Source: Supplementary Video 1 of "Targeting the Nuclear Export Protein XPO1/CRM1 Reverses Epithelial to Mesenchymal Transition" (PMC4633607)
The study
The authors use human mammary epithelial cells transduced with the transcription factor Snail (HMLE-snail), in which this single gene induces EMT. They expose the cells to inhibitors of XPO1 (selinexor, KPT-185, leptomycin B) or to control treatments, and examine cell shape, EMT markers, growth and survival.

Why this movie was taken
It is the vehicle control in a set of four live recordings; the other three show cells given an XPO1 inhibitor. HMLE-snail cells were plated overnight in a 100 mm dish, washed with PBS and incubated with DMSO only for 3 h while being filmed at 40x (stated) on an EVOS FL microscope. It is a single greyscale transmitted-light view; no fluorescent marker is described. The file has 13 frames; the frame interval is not stated, and no clock or scale bar is visible in the frames supplied. The identification rests on the file caption and order; the frames carry no treatment label.

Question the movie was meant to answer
What do the shape and behaviour of HMLE-snail cells look like over 3 h in vehicle alone, as a baseline for the drug-treated recordings?

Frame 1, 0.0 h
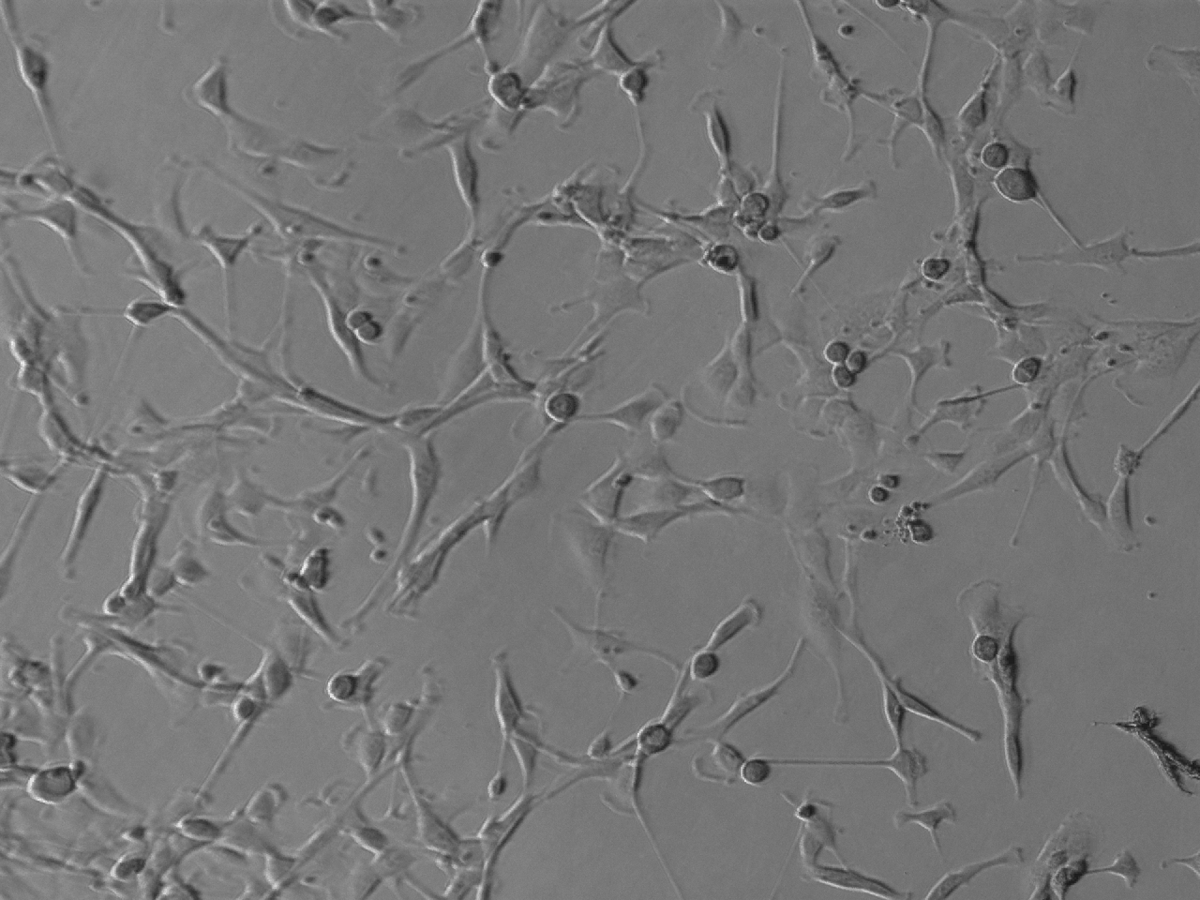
These mammary epithelial cells have been pushed into a mesenchymal state by one transcription factor. In other work, Snail represses E-cadherin and other junction genes. Cells then lose their cobblestone sheet and apical-basal polarity, build vimentin and stress fibres, and crawl individually. XPO1 works with RanGTP to carry proteins bearing export signals out of the nucleus, Snail itself among its reported cargoes, so the wider study asks whether this state depends on export. Here DMSO alone should leave export running, and the recording tests how stable the cells' shape and behaviour are without drug.

The cells already look mesenchymal: most are spindle-shaped or stellate, with long tapering processes and some broad, thin lamellae, and no compact epithelial islands are visible. They are not fully solitary, since many align end to end into branching cords around bare substrate, touching along narrow contacts rather than continuous borders. The thin, straight processes joining distant cells are probably trailing tails or retraction fibres under tension.

Scattered round, refractile cells could be in mitosis, loosely attached or dying; paired ones may be recent daughters. A cluster of small fragments suggests some death before filming. Only later frames can separate these and show whether the cells migrate.

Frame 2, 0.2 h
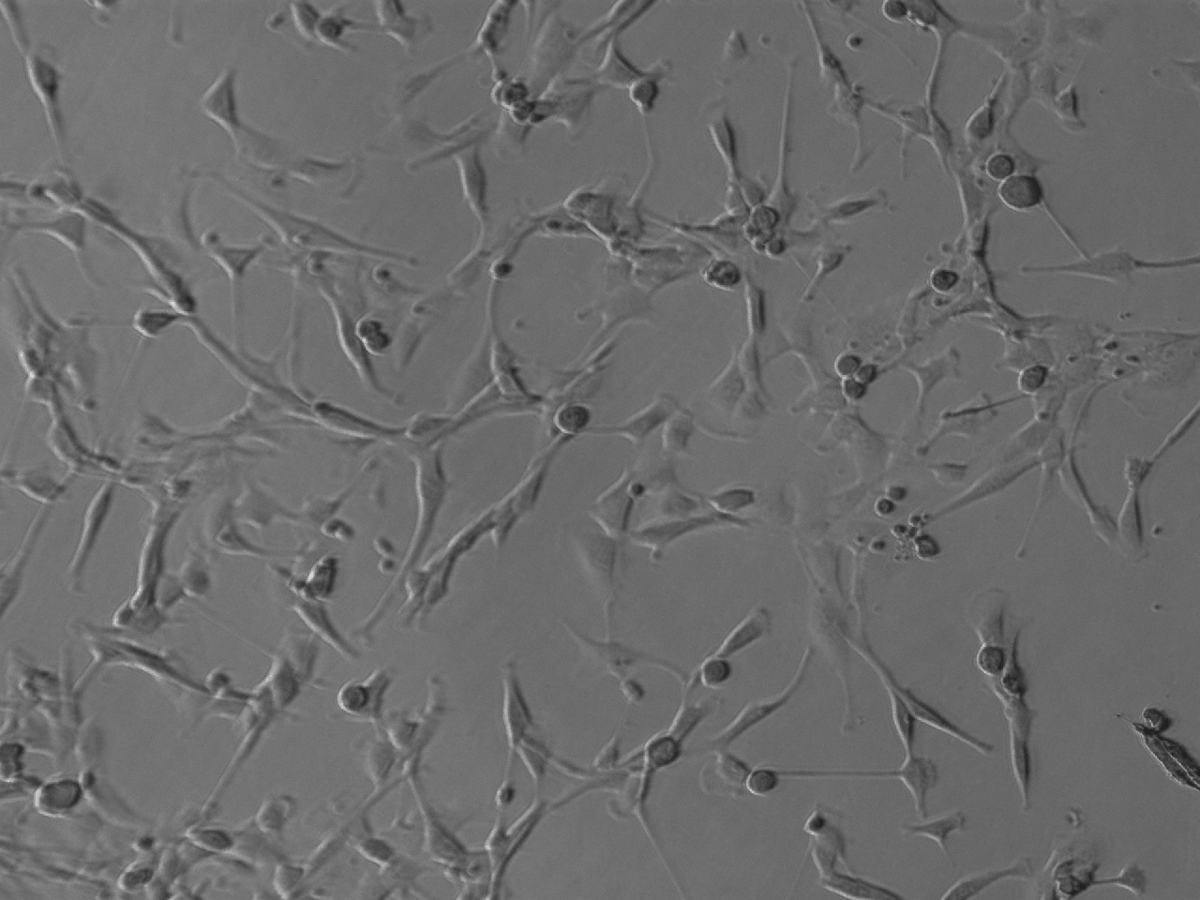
The cells keep their mesenchymal shape and network while individual cells remodel locally, as expected if DMSO leaves the cytoskeleton and adhesion working. Nearly everything shifts together, which is drift of the dish rather than migration. The cords still outline the same bare gaps, and the long, straight tether between two cells persists, so adhesions at both ends are probably holding under tension.

Against that stable frame, one large round cell at the top of the field has become a cluster of at least two smaller rounded bodies. It was probably in mitosis and has cleaved, although blebbing or early apoptotic break-up could look similar; daughters should later flatten and spread. In the lower-left network, a rounded body beside a long process is no longer distinct: it may have respread, or detached and left. Near the right side, a cell's broad lamella has narrowed, suggesting actomyosin-driven retraction. Most other round cells remain round, so their fate is unresolved.

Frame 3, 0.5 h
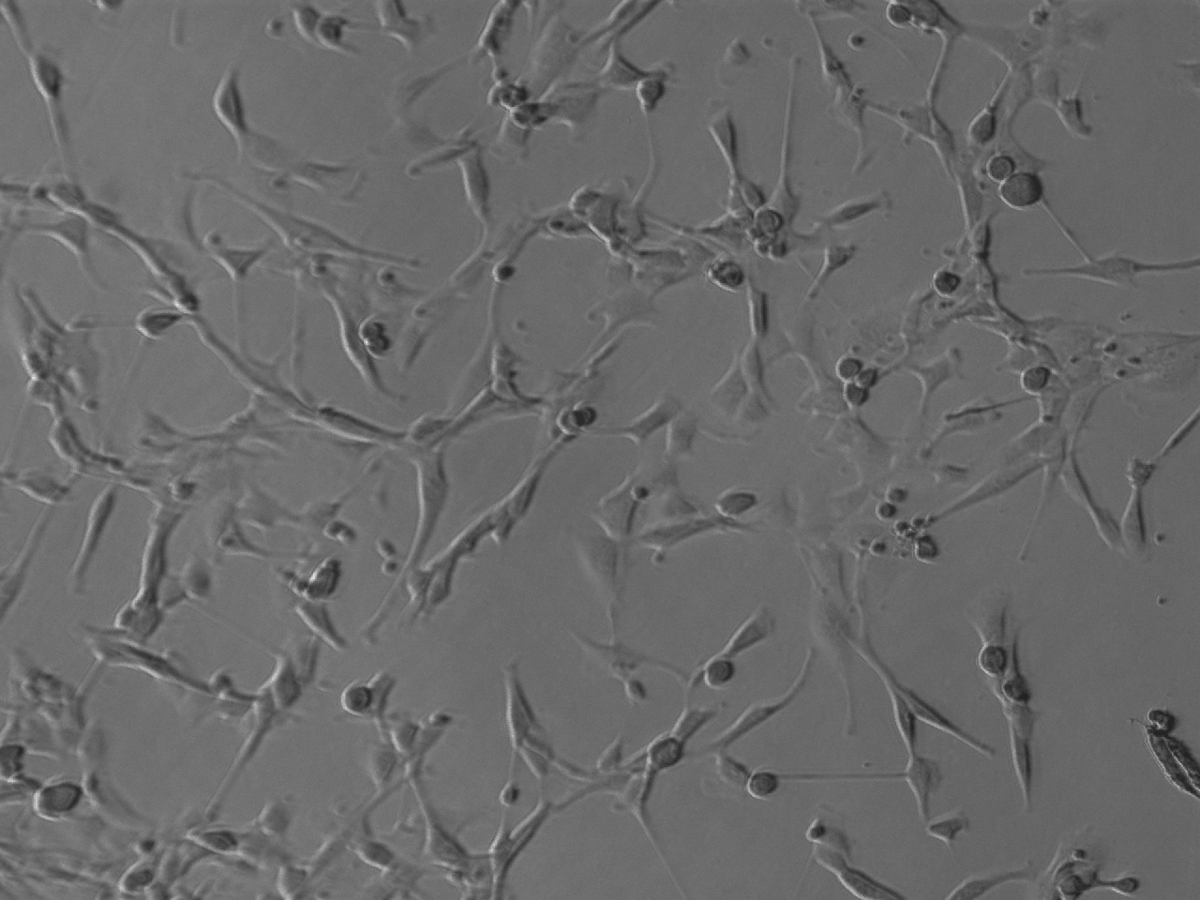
The cells are still cycling and dividing under vehicle. The clearest case is a large round cell seated at the junction of two cords, which has become two tightly apposed bodies in one interval. This fits cytokinesis, in which a RhoA-driven actomyosin ring pinches a rounded mitotic cell in two. An apoptotic cell can also break into lobes, so flattening of both bodies would be the test. The pair remains at the junction, and the cords meeting there keep their paths.

The earlier cluster at the top of the field still has separate bodies but has not clearly respread, so division there remains probable rather than proven.

Just right of this centre, a narrow cell at the end of a spindle group has become a broader, plumper oval, probably retracting its ends, perhaps before mitosis. Near the bottom right, a small stellate cell has pulled in its arms, suggesting actomyosin contraction outpacing local adhesion. The long tether and overall mesenchymal network persist, so these are local changes, not a population-wide shift.

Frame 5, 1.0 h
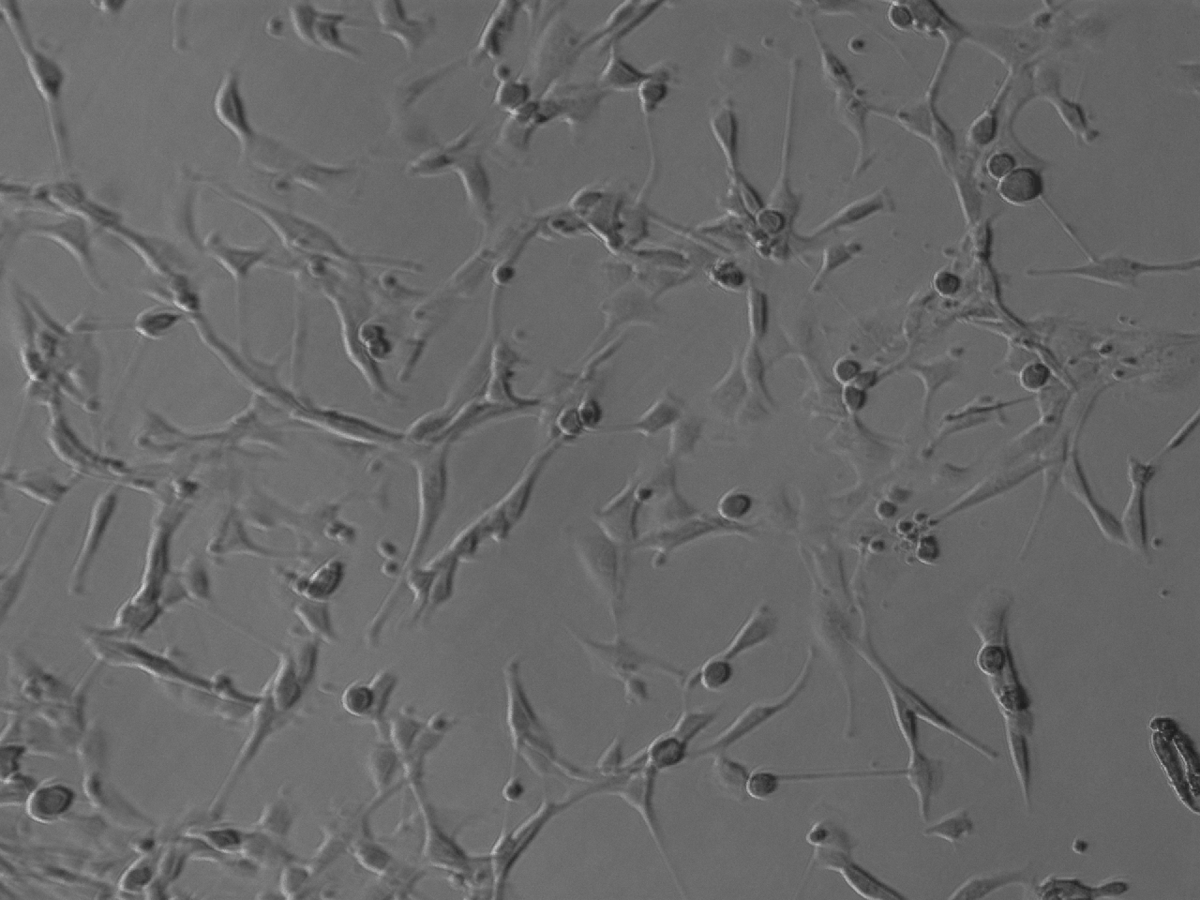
The vehicle-treated cells keep rounding up, dividing and spreading while their network holds, so the baseline is dynamic at the level of single cells. At the cord junction, the two bodies have drawn apart and are similar in size, each about 0.8 of the original cell's diameter, as expected if one sphere halves its volume. This strengthens the case for cytokinesis over apoptotic break-up, although neither has flattened. The plump oval cell to their right has become rounder, as expected if its cortex is stiffening and its adhesions loosening for mitosis; detachment remains possible.

The cluster at the top has lost its lobes: its upper body is now smooth and angular, and its lower body paler. The lobes were probably reversible blebs. Blebs also form in cytokinesis and cell spreading, not only in apoptosis (PMC6391022), so recovery keeps division plausible and makes death less likely.

Elsewhere a rounded cell near the upper left edge has flattened, and the small stellate cell at lower right has extended points again. The strongest retraction is beside it, where a cell at the bottom edge has withdrawn its whole broad lamella and gathered into a dense mass. In the nearby spindle pair, the lower round body has become irregular and granular, which could be spreading or blebbing.

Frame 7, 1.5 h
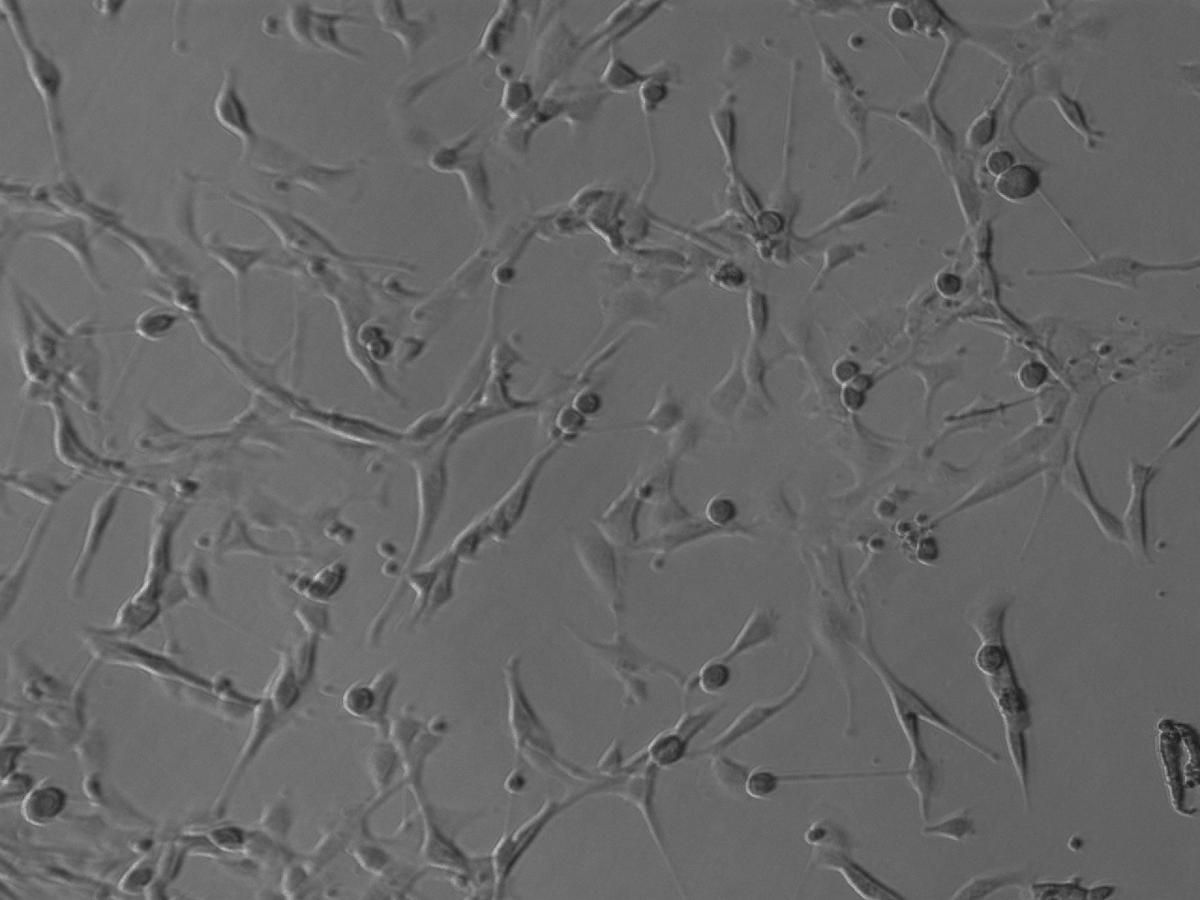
Contractile rounding dominates this interval, while the network as a whole holds its shape. The clearest case is a cell in the upper middle: it pulled in its long side arm early on and gathered its body into a compact, rounded mass, still anchored by the process below. Such quick retraction suggests actomyosin tension releasing adhesions on one side only. The small cell tethered to the cord junction also narrowed, and a spindle beside the paired round cells to the left became compact. These could be pauses in migration or the start of mitotic rounding.

The plump oval cell has become nearly spherical and shifted slightly along its neighbours. This fits mitotic entry, but no cleavage shows and detachment is still possible.

At the cord junction, one body has swung outward from its partner. Both remain smooth but unspread, so division stays likely rather than proven. The granular body in the spindle pair has not flattened, giving no support for spreading.

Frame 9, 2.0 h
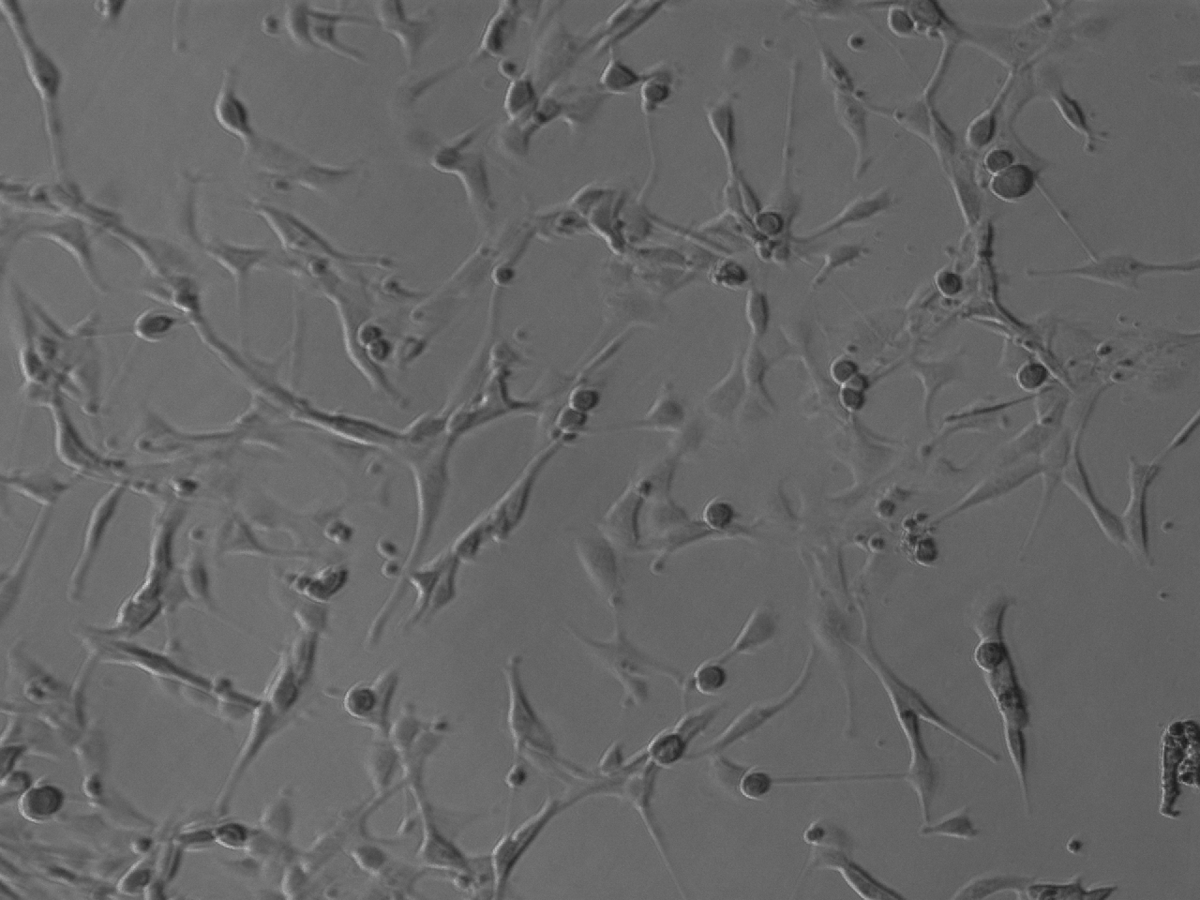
The population is in a quiet phase: the cords, bare gaps and long tether all persist, so adhesion and tension stay roughly balanced under vehicle. Remodelling is confined to single cells. The clearest change is along the bottom left, where a thin cell beside a plump one has thickened, so two ovals now lie end to end. This is probably contraction of a neighbour; a late division could look similar, but no furrow was caught. In the upper left, a long spindle has drawn in both tips and become shorter, as when actomyosin pulls in weakly anchored ends.

At the top of the field, the two formerly lobed bodies continue to respread: the upper is a smooth, elongated wedge and the lower has thinned almost to the background. That is what daughters do after mitosis, so division is probable there, although a single blebbing cell that recovered could look alike.

At the cord junction, the lower body looks squarer, but neither has clearly flattened about 1.5 h after the pair appeared. In cultured MCF10A mammary cells, respreading is already measurable about 10 min after anaphase begins (PMC7614879), so if these are daughters, their spreading is delayed. The formerly plump cell stays spherical without cleaving. Round cells unchanged since the start are less likely to be in ordinary mitosis, and more likely poorly attached, arrested or dying.

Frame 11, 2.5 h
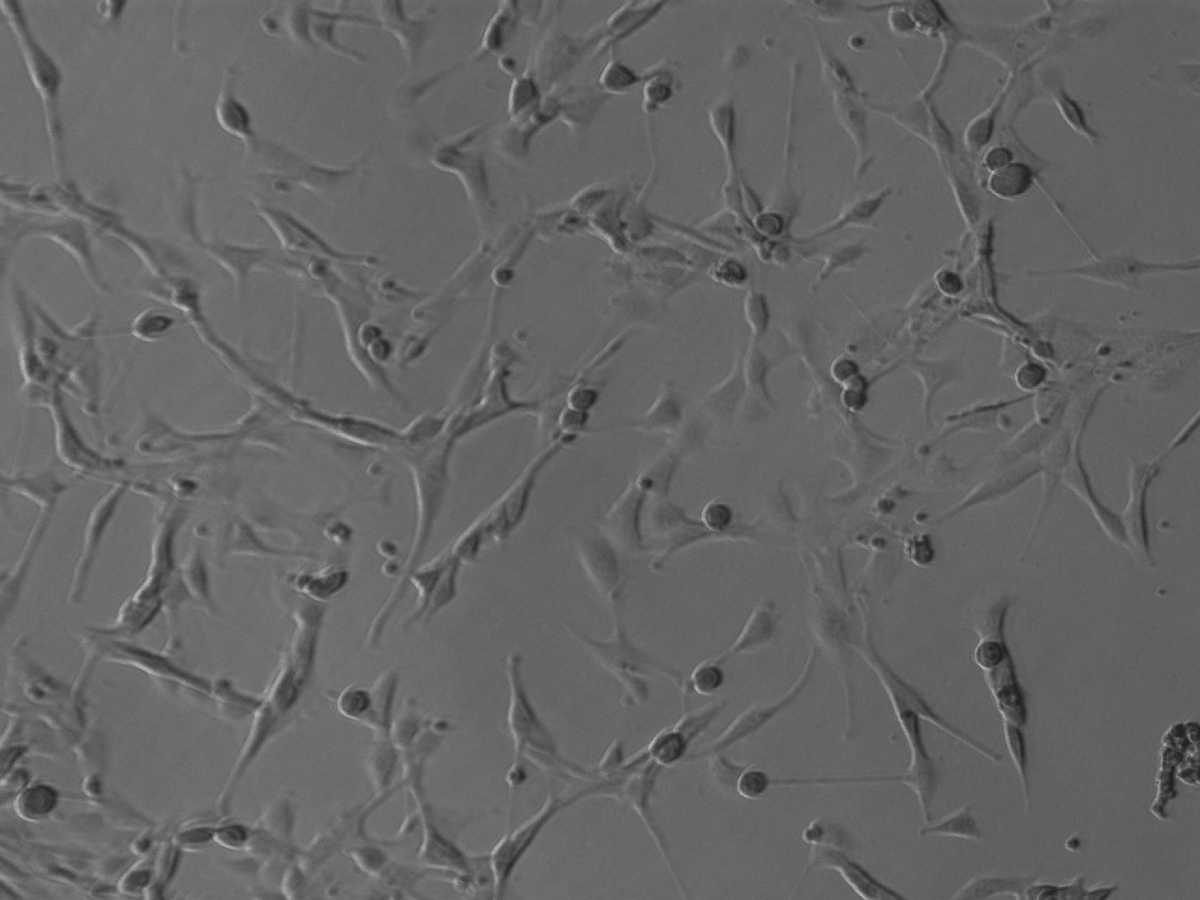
The cells keep a steady mesenchymal network under vehicle, and the changes are again local and mostly contractile. The upper-left spindle has drawn in more of its right-hand tip, and a small spindle near the upper right edge has lost its forked foot and become tapered. Both fit actomyosin pulling in weakly held ends, probably during slow, non-persistent migration.

The opposite happens in the upper middle, where the knob-like cell has become paler and more angular along its arm, probably flattening again, so its earlier rounding was at least partly reversible. The two ovals at the bottom left stay end to end, with only slight further thickening.

In the fragment cluster right of centre, small bodies that were separate now merge into one granular mass, suggesting dying material clumping rather than a cell recovering.

The spherical cell to the right of the cord junction still neither spreads nor cleaves, which weakens the mitotic reading for that cell. The paired bodies at the junction also remain rounded. Their failure to spread does not undo the split seen earlier, but it leaves open whether they are healthy daughters.

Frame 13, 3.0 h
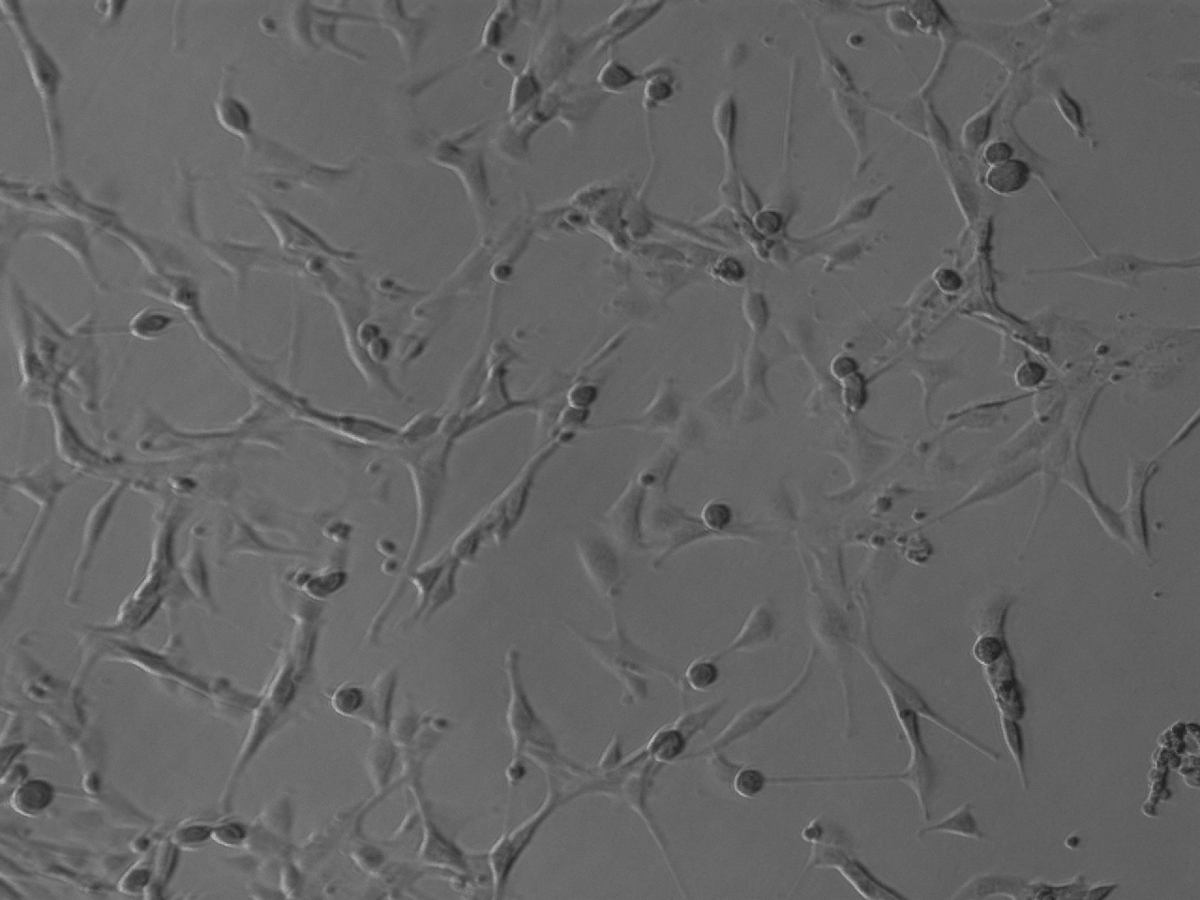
The vehicle-treated cells finish as they began, a mesenchymal network with its cords, gaps and long tether intact, so the baseline combines stable population shape with local remodelling and some death. In the fragment cluster, the dark, compact granular mass has paled by mid-interval and become a lumpy rosette, while nearby round cells keep most of their contrast. That suggests late apoptotic or necrotic material losing membrane integrity and contents.

Among the three round cells right of centre, above the fragments, the upper one stays spherical while the lower two, still distinct at the start of the interval, have lost the boundary between them. They now look like one paler, uneven, elongated body with a small knob at its far end. They could be flattening against each other or starting to break down. The upper-left spindle continues to draw in its right-hand tip, probably through actomyosin contraction.

The pair at the cord junction and the spherical cell to its right still show no spreading, and the sphere has not cleaved. One division is therefore strongly suggested at the junction by its clean split, and another is probable at the top of the field, where the two bodies did respread; without a chromatin marker neither is proven.

